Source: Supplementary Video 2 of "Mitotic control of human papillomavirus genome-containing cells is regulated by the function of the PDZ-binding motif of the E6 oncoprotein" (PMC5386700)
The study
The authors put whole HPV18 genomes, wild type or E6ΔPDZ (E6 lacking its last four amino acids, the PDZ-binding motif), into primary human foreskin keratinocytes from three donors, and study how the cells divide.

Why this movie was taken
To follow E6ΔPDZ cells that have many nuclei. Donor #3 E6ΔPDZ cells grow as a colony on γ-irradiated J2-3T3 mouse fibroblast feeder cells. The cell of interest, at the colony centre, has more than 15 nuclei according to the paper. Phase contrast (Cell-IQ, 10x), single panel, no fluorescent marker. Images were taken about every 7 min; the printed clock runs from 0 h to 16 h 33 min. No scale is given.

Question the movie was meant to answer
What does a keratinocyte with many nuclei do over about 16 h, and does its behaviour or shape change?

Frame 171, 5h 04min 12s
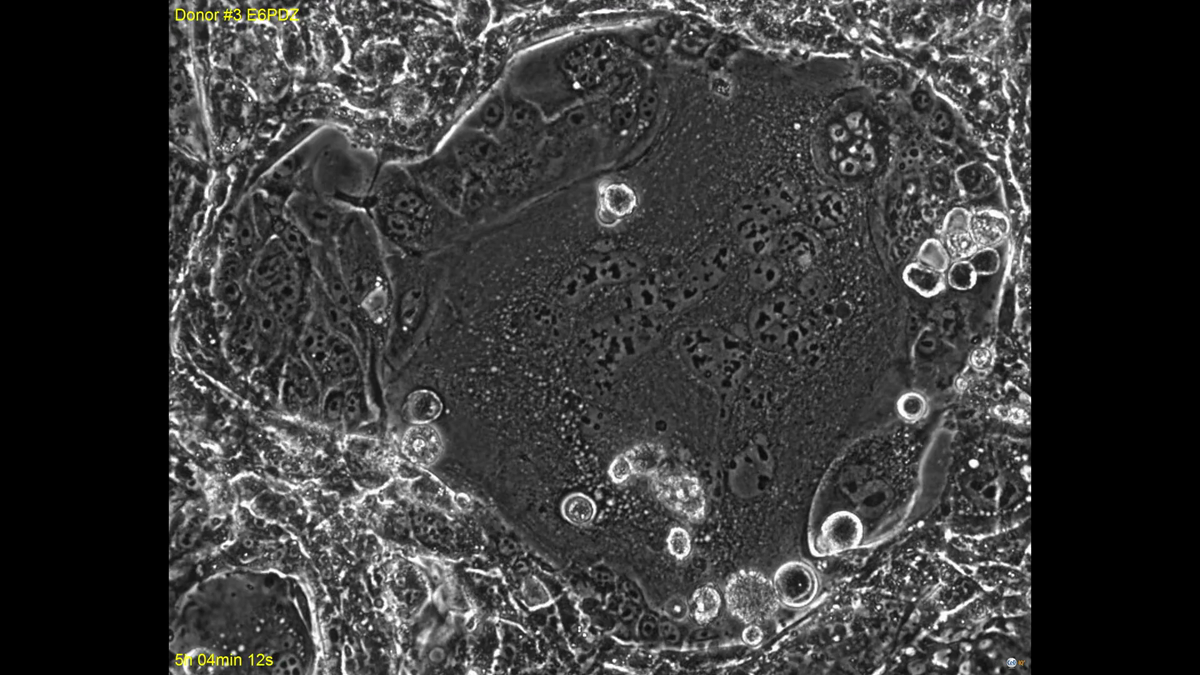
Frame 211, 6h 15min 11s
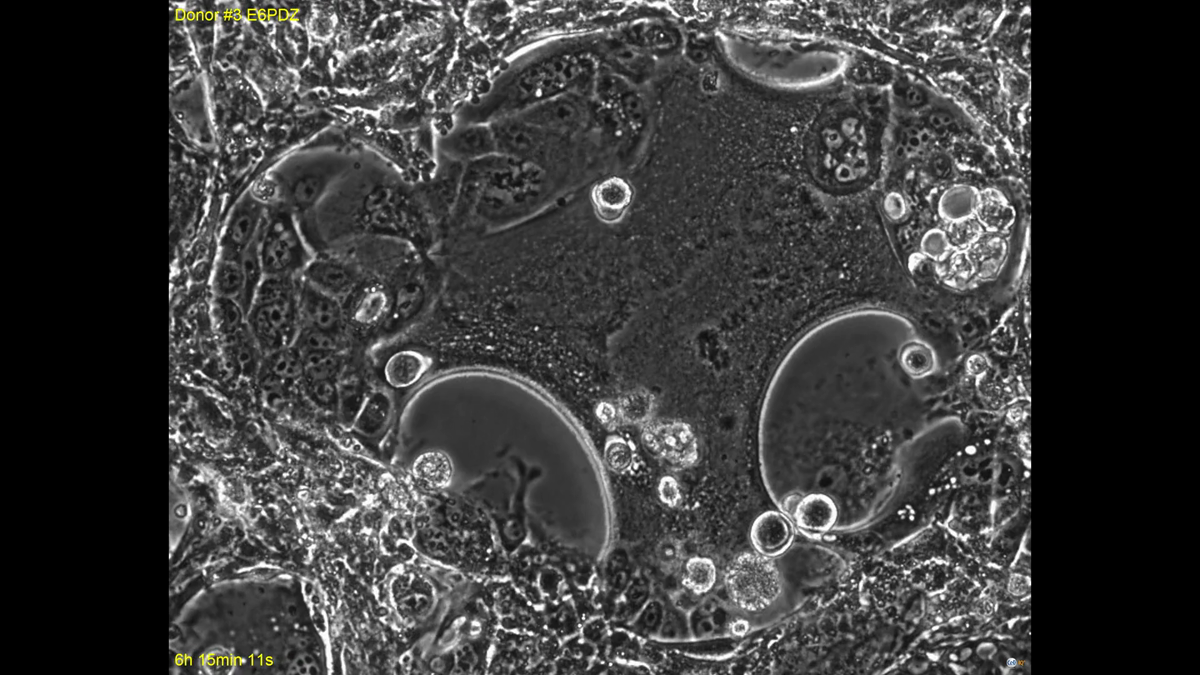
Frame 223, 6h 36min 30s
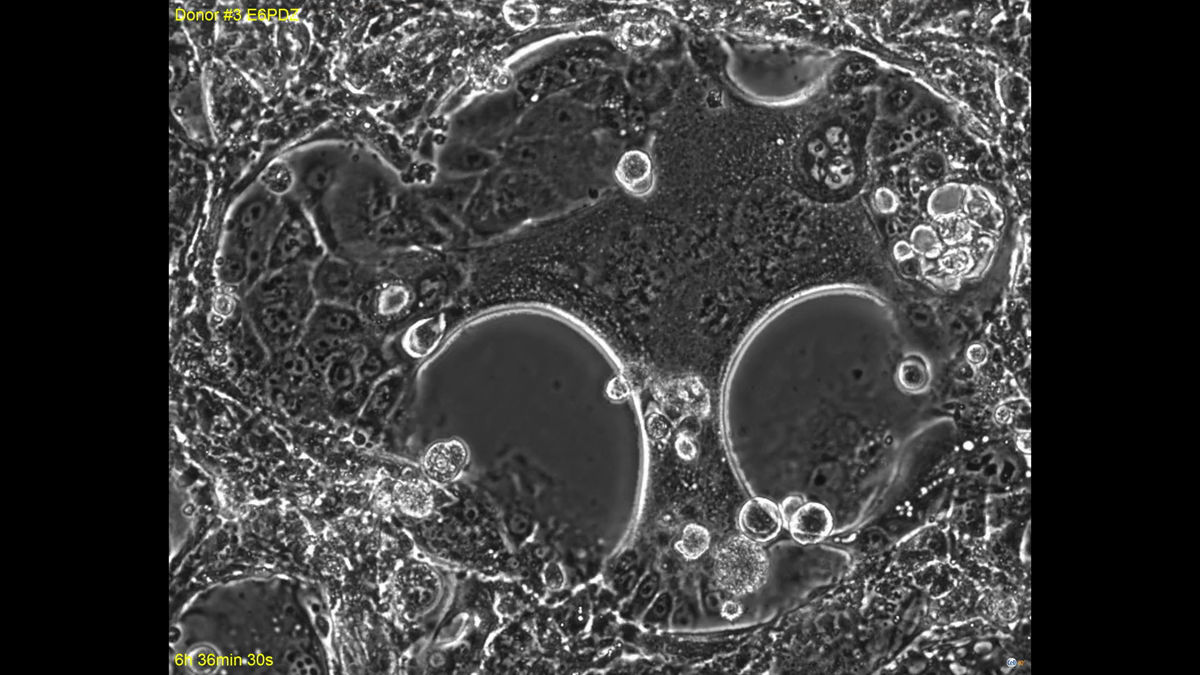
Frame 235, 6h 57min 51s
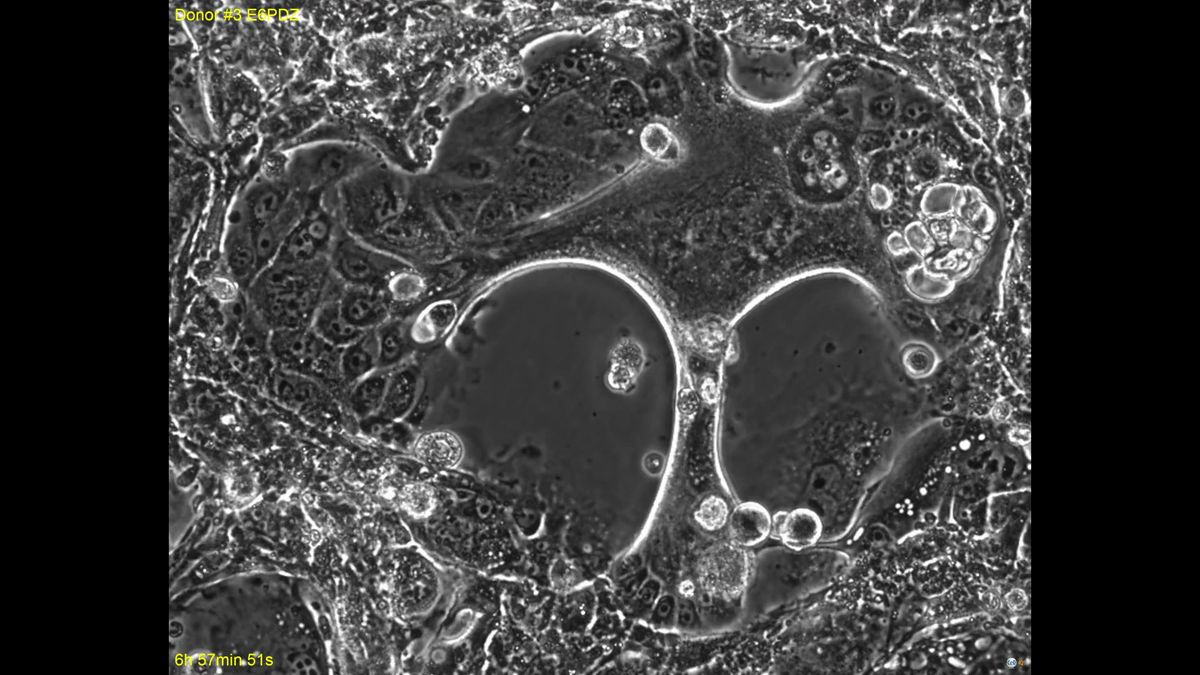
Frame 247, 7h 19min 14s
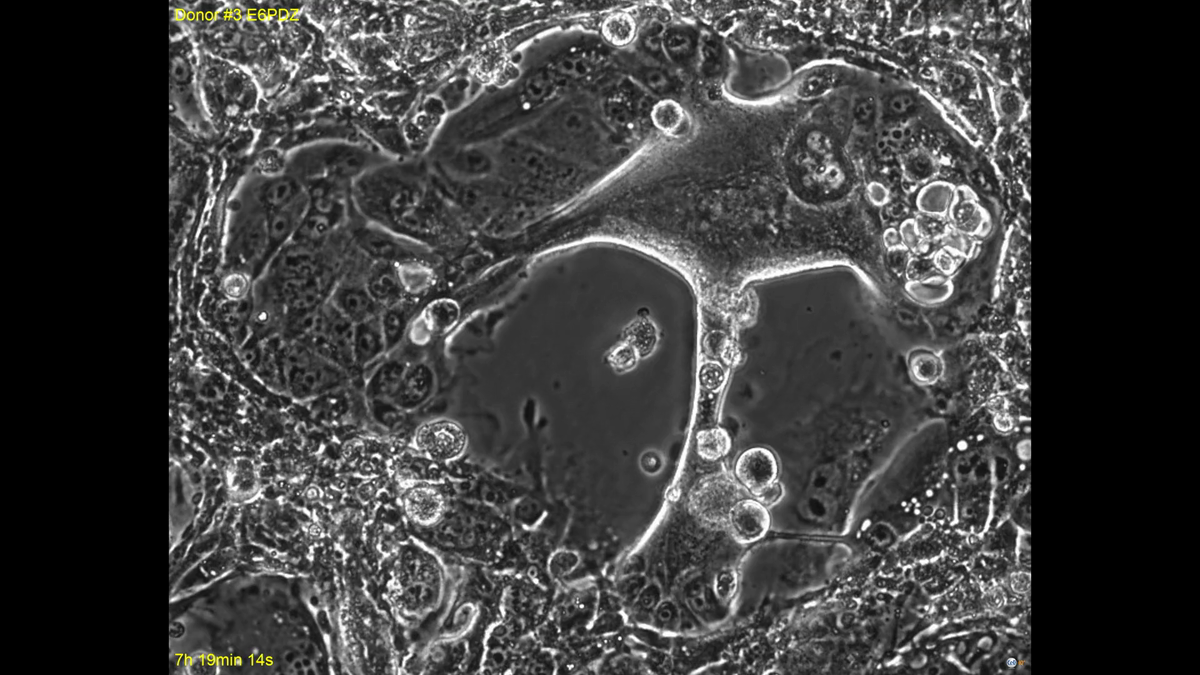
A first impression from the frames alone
Nuclear loss and margin release follow the same bottom-to-top order, as a mitotic wave through one cytoplasm would. Seen: the lower nucleus fades between about 5h47 and 5h54, then the lower central nuclei, and none remain by 6h08. The margins let go in a similar order: the two lower bays are wide by frame 207, while the top bay is distinct only by frame 211. The first nucleus lost lies between the first two bays. Established: active CDK1 can spread through shared cytoplasm (trigger waves are known in egg extracts), and it both breaks down nuclear envelopes and weakens adhesion. Inference: one travelling CDK1 front could explain both sequences, so this flat cell would show a mitotic wave in an intact human cell without a label. With images about 7 min apart, the order rests on only a few time points. Weaker substrate adhesion beside the feeders could set the margin order independently.

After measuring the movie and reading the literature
Nuclei dissolve in sequence across one giant cell
In one giant human skin cell with many nuclei, the nuclei vanish for an attempted cell division from the bottom of the cell to the top over about 14 minutes, seen in only three time steps, while the cell's edge lets go in a roughly but not strictly similar order.

A huge, flat keratinocyte with more than 15 nuclei attempts mitosis near 5h50 of this movie. What cannot be tested comes first: there is no CDK1 sensor, no scale, no second giant cell and one image per about 7 min. The movie can show an order, not its cause.

The nuclear order is real in this one cell. At 5h53:51 the lowest nucleus has almost gone while all central nuclei are sharp. At 6h00:58 the lower central nuclei are ghosts, yet the upper row and upper-right group keep crisp nucleoli. At 6h08:06 these have gone, except a remnant at top right. I scored how much of each nucleolar pattern survived: 2, then 5, then 8 of 15 nuclei are lost in three successive intervals, and 15 of 15 follow the bottom-to-top order. Loss time rises with distance from the first-lost nucleus (Spearman 0.875; plane permutation p 5e-5). Without the lowest nucleus the order holds (rho -0.82). An automatic set of 77 spots shows a weaker trend of the same sign. Neighbouring nucleoli keep 78–90% of their pattern, so focus is not the cause.

Evidence against: two nuclei lie near the threshold, and a threshold of 0.7 would move the top-right one out of order, though by eye it persists longest. A cruder first score showed no order. Two small left-hand nuclei are not in the 15. None of the four other movies gives a repeat; one WT cell hints at it, unmeasured.

The margin follows only loosely. The lower-left gap appears by 5h53:51, the right bay jumps by 6h00:58, and the top opens last, between 6h08 and 6h15. But the bottom gap, the lowest of four, is not first, and the right edge had been creeping back since about 5h04, before any nucleus went. Adhesions are also known to be dismantled in G2 while CDK1 is inhibited. A single front setting both orders is possible, not shown.

A travelling mitotic state is a fair inference: frog extracts lose nuclei in sequence at about 20–60 µm/min. Diffusion from one early nucleus, or a preset timing gradient, would look the same with three time steps.

The source paper says only that such cells enter mitosis and attempt division; Figure 2, its live-imaging figure, shows other cells. My searches found no such order in a human multinucleate somatic cell. I rate it a new case of a known kind, resting on one cell.

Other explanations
1. Timing gradient without communication (nearby nuclei or cytoplasm share similar cell-cycle timing). For: gives the same smooth order. Against: nothing decisive. ~30%.
2. Diffusion of active kinase from the first nucleus. For: not excluded at an unknown scale. Against: loss time is near linear with distance, but three time classes cannot separate linear from quadratic. ~15%.
3. Mechanical cause: retraction distorts or thins the lower region first, so nuclei fade there. For: the right edge creeps back before any nucleus is lost. Against: upper nuclei go in the image before the top margin opens; clumps appear afterwards. <10% for the nuclei.
4. Margin order set separately by adhesion, tension and neighbours near the feeders. For: early right-edge creep; bottom gap not first; only 4 sites. Against: each opening falls within about one image of loss of the nearest nuclei. ~60% for the margin part.
5. Focus, illumination or compression artefact. For: the left granule box loses some sharpness. Against: neighbouring nucleoli and the other granule boxes hold. <3%.

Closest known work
Nearest, opened: PMC7314552 (passages). Mitotic waves in Xenopus egg extract, read from nuclei disappearing in sequence, about 20 µm/min in one experiment and 60 µm/min in another, starting at nuclei; it cites waves in large frog cells and the Drosophila syncytium. Same: ordered loss of nuclei in shared cytoplasm, here also starting at a nucleus. Different: extract, cycling, fluorescent, millimetres; no adhesion. Left as new: one example of such an order in a human somatic cell with many nuclei, in phase contrast; the margin order is only loosely linked.
Opened: PMC6122981 (passages). Adhesions are dismantled in G2 by cyclin B1 and Wee1 inhibition of CDK1, before mitosis. Same topic as the margin claim, but it speaks against a single active-CDK1 front doing both, and fits the early right-edge creep.
Abstract only: PMC3813724 (mitotic wavefronts in the fly syncytium); PMC7755385 (nucleus as pacemaker in frog extract); PMC9106588 (CDK1–cyclin B1 and focal adhesion disassembly at mitotic entry); PMC2669054 (multinucleate sarcoma giant cells in live video, no wave in the abstract).
No hit showed a spatial mitotic-entry wave in a human multinucleate somatic cell; older fusion literature may not be covered by the search.

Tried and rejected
First per-nucleus score (maximum darkness in a window) showed no order (R2 0.12, p 0.41). It picked up cytoplasmic texture and new clumps after a nucleus had plainly gone. Template retention replaced it; that choice, the nucleus list and the 0.6 threshold were made after seeing the images. The 77 automatic spots include cytoplasmic granules, and spots in one nucleus are not independent. A small lower-left nucleus could not be scored reliably by a check and was left out of a check, as was a far-left one; both are missing from the count of 15. Margin frame-difference boxes and the lower-left and bottom rays were confused by debris, so those two sites rest on viewing. No physical speed is given, because no scale is stated. A check failed on a missing module.

